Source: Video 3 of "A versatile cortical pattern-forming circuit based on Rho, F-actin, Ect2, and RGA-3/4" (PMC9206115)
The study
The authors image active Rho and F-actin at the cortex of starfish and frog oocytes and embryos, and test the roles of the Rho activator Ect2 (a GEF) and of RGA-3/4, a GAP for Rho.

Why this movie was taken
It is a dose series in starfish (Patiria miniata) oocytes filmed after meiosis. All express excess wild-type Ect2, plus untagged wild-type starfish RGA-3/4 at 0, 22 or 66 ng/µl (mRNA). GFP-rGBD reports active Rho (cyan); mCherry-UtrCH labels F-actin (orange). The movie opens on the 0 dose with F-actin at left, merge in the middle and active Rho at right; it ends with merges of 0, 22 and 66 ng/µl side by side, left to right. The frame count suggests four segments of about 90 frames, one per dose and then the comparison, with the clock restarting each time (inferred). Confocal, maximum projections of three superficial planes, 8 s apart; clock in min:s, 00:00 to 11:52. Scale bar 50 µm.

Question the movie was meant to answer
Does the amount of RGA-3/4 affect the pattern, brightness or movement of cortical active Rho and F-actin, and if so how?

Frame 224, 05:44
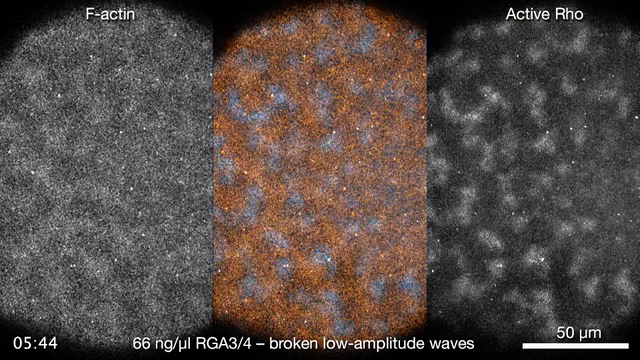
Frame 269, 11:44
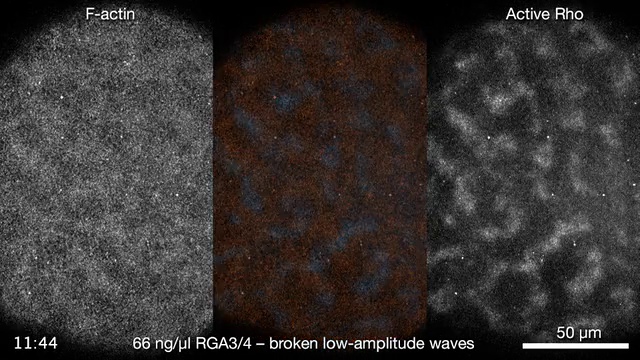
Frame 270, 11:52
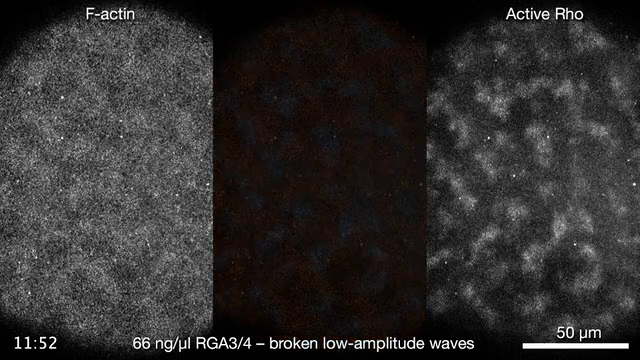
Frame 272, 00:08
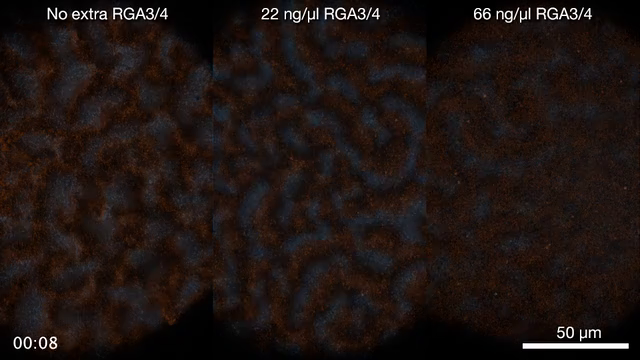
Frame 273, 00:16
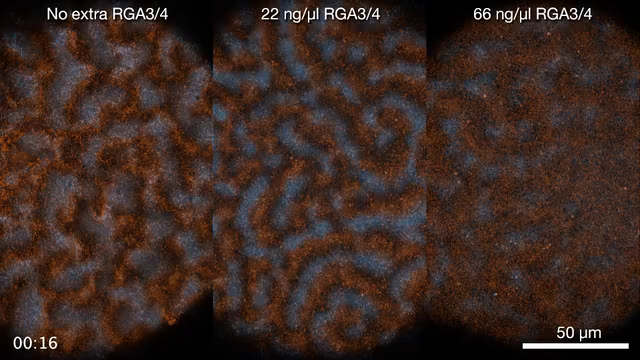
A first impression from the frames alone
A small round F-actin ring, only faintly Rho-positive, appears in wave-poor cortex and looks like a compact spot 24 s later. At 07:20 one sharp ring, roughly 3–4 µm across with a dark centre, is bright with UtrCH and much weaker with rGBD. In the replay an F-actin-rich spot lies at the same place at 07:44. The ring is not obvious in the 06:00 or 08:48 sheets. It is much smaller and crisper than any wave, and the waves in this cell carry almost no visible F-actin in a single frame, so it is probably not part of the wave cycle. A short-lived actin ring that closes would fit an actin coat around an exocytosing cortical granule or vesicle, or a tiny spontaneous wound being closed; both use Rho and actin in other eggs (established). A fluorescent bead, bubble or out-of-focus particle is the main alternative. If it is a closing ring, Rho-driven actin assembly can still be strong locally under a GAP load that flattens the waves.

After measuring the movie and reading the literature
A tiny hole gains Rho, then actin ring
Once, in one starfish egg with damped Rho waves, a round dark hole about 3 µm wide opened within 8 seconds, was ringed first by active Rho and about 20 seconds later by much brighter actin, and then filled in and faded within about a minute of opening.

What is seen is one event in one of three oocytes. What opened the hole is untested, because nothing in the film marks membrane, cargo, leakage or calcium.

The reader saw a small actin ring at 07:20 in the oocyte given most RGA-3/4. It is there, but it is the middle of a longer event. At 06:48 the spot is ordinary cortex under a passing Rho wave. Eight seconds later a black disc has opened in both channels, with a Rho rim and only a weak actin rim. Rho peaks at 07:04-07:12; actin peaks at 07:28, when most of the Rho has gone. 'Only faintly Rho-positive' therefore reflects the frame chosen. The crest shrinks from about 3.1 to 2.1 µm while the centre fills; the fit then widens again and a thin ring is visible at 07:52, so this is not clean constriction to a point.

Artefact is unlikely: no drift, a different course in each channel, many frames. The second appearance in the film is a replay.

The delay from Rho to actin in the ring, about 20 s, lies within that of the waves in the same cell, 16-24 s. The hole may thus drive the same feedback, only harder: ring actin is about 130 grey levels above its surround, against wave modulation of about 10-20. One event sampled every 8 s cannot exclude coincidence. It does show that strong local actin assembly is still possible in this cell.

The spot also brightens with the next two waves, 72 s apart. A first test against all positions made this look exceptional. Against positions already equally bright, 1.4% do as well for Rho and 1.2% for actin, and some places carry larger lasting excess. Rho was also raised just before the hole. Local memory is thus only a suggestion.

Vesicle or granule fusion followed by an actin coat is my first choice (about 55%), from the known order in other secretory cells (PMC7348895). A tiny wound is the main rival (about 28%).

A detector scoring this event 8.57 found nothing above 3.9 in two other oocytes here or in three other starfish movies, two of which lack an actin probe. No dose effect can be claimed.

The paper does not mention the event. Fig. 1E and Fig. S1F-H, which show this experiment, contain no ring. The kind of event is known; the setting is what is new. Test: membrane and granule-content markers at 1-2 s intervals, events counted per cell and dose, and small laser holes for comparison.

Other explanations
1. Small spontaneous or light-induced membrane wound, about 28%. For: hole, Rho ring, closing actin ring, lingering mark. Against: no visible widening after onset, Rho and actin crests nearly equal in diameter, filled in about 30-40 s. Not excluded without a membrane or dye-entry marker.
2. Pit made by cortical contraction, or engulfment of an attached particle or microbe, about 12%. Against: the hole precedes most of the Rho and actin. A Rho excess was already present at 232 (z 3.3), which speaks a little for it.
3. Bead, bubble, defocus ring or compression artefact, under 3%. Against: stationary, channel-specific timing, 8 or more frames.
4. Wave feature such as a spiral core, under 3%. Against: far smaller and sharper; site actin about 130 grey levels above its surround against wave modulation of about 10-20.

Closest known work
Nearest opened: PMC7348895, review: Rho GTPases recruited to or activated on fused vesicles, then actin coats form and compress; Xenopus cortical granules via Cdc42, with Drosophila glue granules cited (Rousso 2016). Same: order and geometry. Left as new: one case seen in a starfish egg cortex that carries Rho waves, with a ring delay indistinguishable from the wave delay at 8 s sampling.
PMC7158055 (opened at passages): echinoderm egg actin and cortical granules; no single-granule Rho/actin ring in the passages read.
PMC4359923, PMC4686765, PMC10501449 (abstract openings only): actin on fused secretory vesicles in other cells.
PMC6636100 (abstract opening only): single-cell wound actin, citing the Xenopus actomyosin ring.
Lead from memory, not found by search: Segal 2018, actin feedback on Rho in fly glue vesicles; it may already cover the mechanism.

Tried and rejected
First ring/hole detector masked out the known event; its null was dropped and the scan redone with the event as positive control. Other-cell and V4 candidates viewed and rejected. Replay as an independent repeat: rejected. 'Unique memory spot': narrowed after brightness-matched controls. Ring fits for actin at 233 and Rho at 239-241 are degenerate, and fits after 241 poor; not used. Phase reset of surrounding waves: annulus Rho peaks at 224, 232, 242, 251, 261 show no clear reset. No dose effect can be claimed from one event.

